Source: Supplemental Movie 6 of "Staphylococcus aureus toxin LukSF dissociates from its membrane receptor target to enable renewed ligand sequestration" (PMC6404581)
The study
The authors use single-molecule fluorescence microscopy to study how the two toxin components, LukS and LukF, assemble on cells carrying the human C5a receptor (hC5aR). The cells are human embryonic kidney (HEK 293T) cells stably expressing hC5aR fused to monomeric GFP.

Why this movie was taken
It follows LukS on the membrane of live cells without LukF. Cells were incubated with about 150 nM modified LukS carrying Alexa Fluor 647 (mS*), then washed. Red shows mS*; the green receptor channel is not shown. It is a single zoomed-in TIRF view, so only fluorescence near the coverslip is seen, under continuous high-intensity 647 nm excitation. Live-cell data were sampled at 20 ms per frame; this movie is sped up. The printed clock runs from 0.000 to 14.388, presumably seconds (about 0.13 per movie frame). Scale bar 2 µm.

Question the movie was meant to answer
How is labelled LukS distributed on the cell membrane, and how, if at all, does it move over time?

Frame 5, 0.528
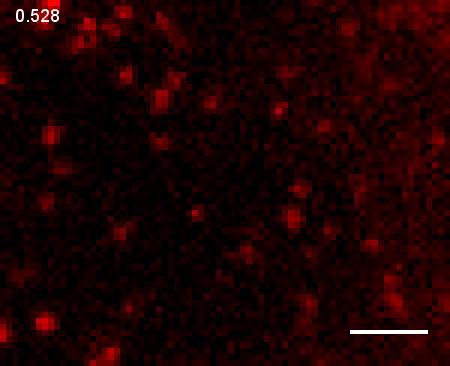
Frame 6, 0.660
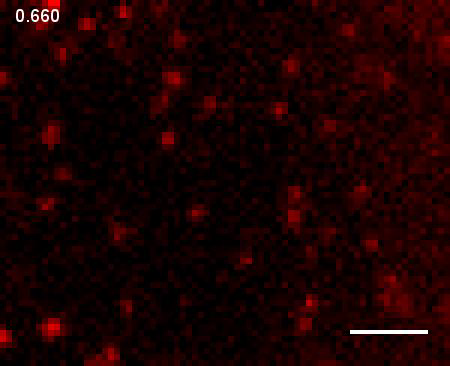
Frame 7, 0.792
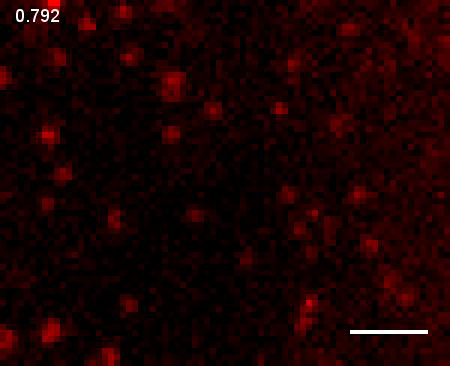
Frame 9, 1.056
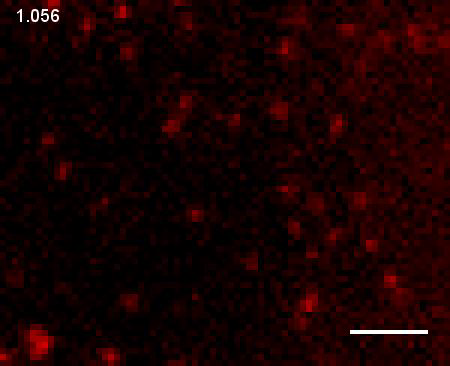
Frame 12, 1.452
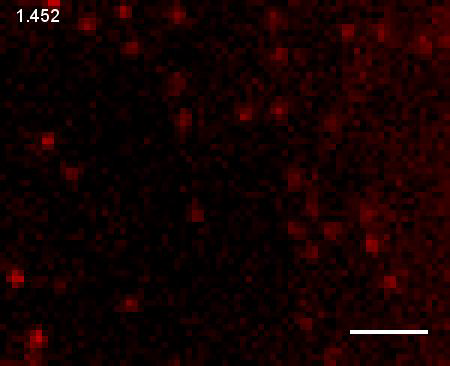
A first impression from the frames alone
One LukS focus appears to switch between nearly held, wandering and arrested. Seen: what looks like one focus creeps by only about 0.2 µm from about 0.53 to 1.58, wanders irregularly over several tenths of a micrometre until about 4.09, then holds within about 0.1 µm from 4.49 to 5.28 before it is lost. Inference: a single LukS complex may change mobility state, so the mixed mobilities may not be fixed classes of receptor-bound versus stuck toxin. Switching would favour a receptor that is transiently trapped, for example by a cortical actin corral, a coated pit or receptor association, over LukS stuck to glass. A chance run of short steps, or one focus replacing another, remains possible.

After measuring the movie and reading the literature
Single toxin spot stops, wanders, then stops again
In one movie, 1 of 19 long-lived spots of the Staphylococcus toxin part LukS on living human cells was clearly pinned, then drifted slowly, then was pinned again within seconds; what pins it is unknown.

Limits first: receptor binding, the nature of the trap and the 20 ms motion could not be tested, because the movie shows neither receptor nor trap markers and its clock advances 0.132 s per frame. The claim is about one LukS focus, 1 of 19 long tracks in this movie.

LukS is the receptor-binding half of a staphylococcal pore-forming toxin. The question is whether one LukS spot on a living cell can change how it moves.

The focus is real and continuous: fitted in every frame from 3 to 42, with steady brightness until a final drop and no dark gap. A still neighbour gives an error of 13-19 nm. The focus arrives (frames 3-7), is held about 0.8 s (frames 8-13), wanders in 127 nm steps (frames 14-33), then is held about 1 s at a site 445 nm away. The early 'creep' is mostly the end of the arrival. One constant diffusion coefficient is rejected: bootstrap p=0.0007, its floor, or about 0.01 after allowing for 19 tracks. Window tests reject it for each hold, though windows were chosen after looking and shuffling gives only 0.022 for the first. The HMM also flagged nine other tracks that I did not accept, so it cannot stand alone.

A similar track exists for labelled LukF in movie 7, 1 of 13: held about 3 s, then mobile again. In movie 5 a cruder screen found tight and spread windows in 19 of 58 tracks in the presumed cell footprint and 0 of 11 presumed off-cell spots, but slow diffusion or crowding could give the same.

The best reading is transient pinning of a membrane-associated particle. Permanent attachment to glass is excluded for this focus. Corral, pit, receptor cluster and brief adhesion to coated glass remain open.

The paper gives each track one diffusion coefficient and cuts at 0.12 µm²/s; Fig. 3G and Fig. S6 plot two classes, not switching. The wandering here, about 0.03 µm²/s, lies below that cutoff, so by inference this track would be filed as immobile. Supplemental Fig. S4 was not viewed.

Stop-and-go motion is well known; nearest is the receptor CCR5 (PMC9307273), then GPI-anchored proteins (PMC5691105) and epsilon-toxin's receptor (PMC3536804). What is left as new is an example with LukS, and a caution that the 'immobile' class may hide slow or intermittent movers.

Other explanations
1. Chance run of short steps under one D (about 5%): window tests p=0.007 or less for each hold, HMM p at its floor; against this, windows were chosen after looking, and the first hold gives only 0.022 by shuffling.
2. One focus replacing another (about 10%): no dark gap, steady intensity, steps no larger than 244 nm; the second site shows mostly low, fluctuating signal in frames 1-20 (-3 to 195, against about 480). A swap within one frame cannot be excluded; frames 3-5 are crowded.
3. Drift, focus change or compression (about 3%): the neighbour 2.8 µm away is still over frames 2-30. It is lost at frame 31, so it does not cover the second hold; another held spot, movie 6 track 13, is still over frames 24-73 (window scatter no more than 47 nm).
4. Brief sticking of toxin or membrane to glass: a rival for the trap, not for the motion (perhaps 15-20% as the trap). 0 of 11 presumed off-cell spots in movie 5 moved and stopped, but on-cell adhesion was not tested.
5. Endocytosis ending the track: abrupt loss fits bleaching better; not excluded.

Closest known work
NEAREST, PMC9307273 (opened, passages): TIRF tracking of the chemoattractant GPCR CCR5; about half of particles fluctuate between Brownian and restricted motion within one track. Same: within-track switching. Left as new: an example with LukS on hC5aR cells.
PMC5691105 (opened, passages): prion protein and Thy1 show repeated temporary arrests, about 0.7-1 s observed. Same: stop-and-go with similar times. Differs: GPI-anchored proteins.
PMC3536804 (opened, passages): tracking of pore-forming epsilon-toxin; its receptor is confined in lipid domains and sometimes hops between them. Differs: toxin, cell, and confinement rather than arrest at the precision limit.
PMC6514008 (opened, passages): mu opioid receptors mobile and immobile, transient confinement within mobile tracks; immobility does not map simply onto clathrin.
PMC5586345 (opened, passages): internalin B bound to MET; immobile, confined and free classes per track.
PMC2768823, PMC4608688 (not opened, abstract openings): two-state HMM on LFA-1 tracks.
Searches for LukS or C5aR tracking returned no report of switching.

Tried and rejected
Movie 6 was not found inside movie 5: best correlation 0.33 over rotations and flips, so no finer-sampled track.
HMM flags at the floor p=0.007 in 11 of 32 zoomed tracks. Besides this focus (movie 6 track 9) and movie 7 track 12, I did not accept: movie 6 tracks 0 (one late jump), 1 and 4 (small early or late shifts), 13 and 14 (held, occasional outlier steps), 15 (faster in its first 5 steps only), 17 (begins with links to noise), and movie 7 tracks 3 and 7 (single jump between two fixed sites). Acceptance was by inspection, so 2 of 32 is a judgement.
Not flagged: continuous wanderers (movie 6 tracks 3, 5, 7, 10, 11; movie 7 tracks 9, 10) and held spots (movie 6 tracks 6, 8; movie 7 tracks 5, 8, 11).
The movie-5 windows are not a test of switching: one slow diffuser can give both kinds, and no track stayed spread throughout (0 of 215), a sign that the linker favours slow spots.
A joint script returned nothing and was rerun in two parts.

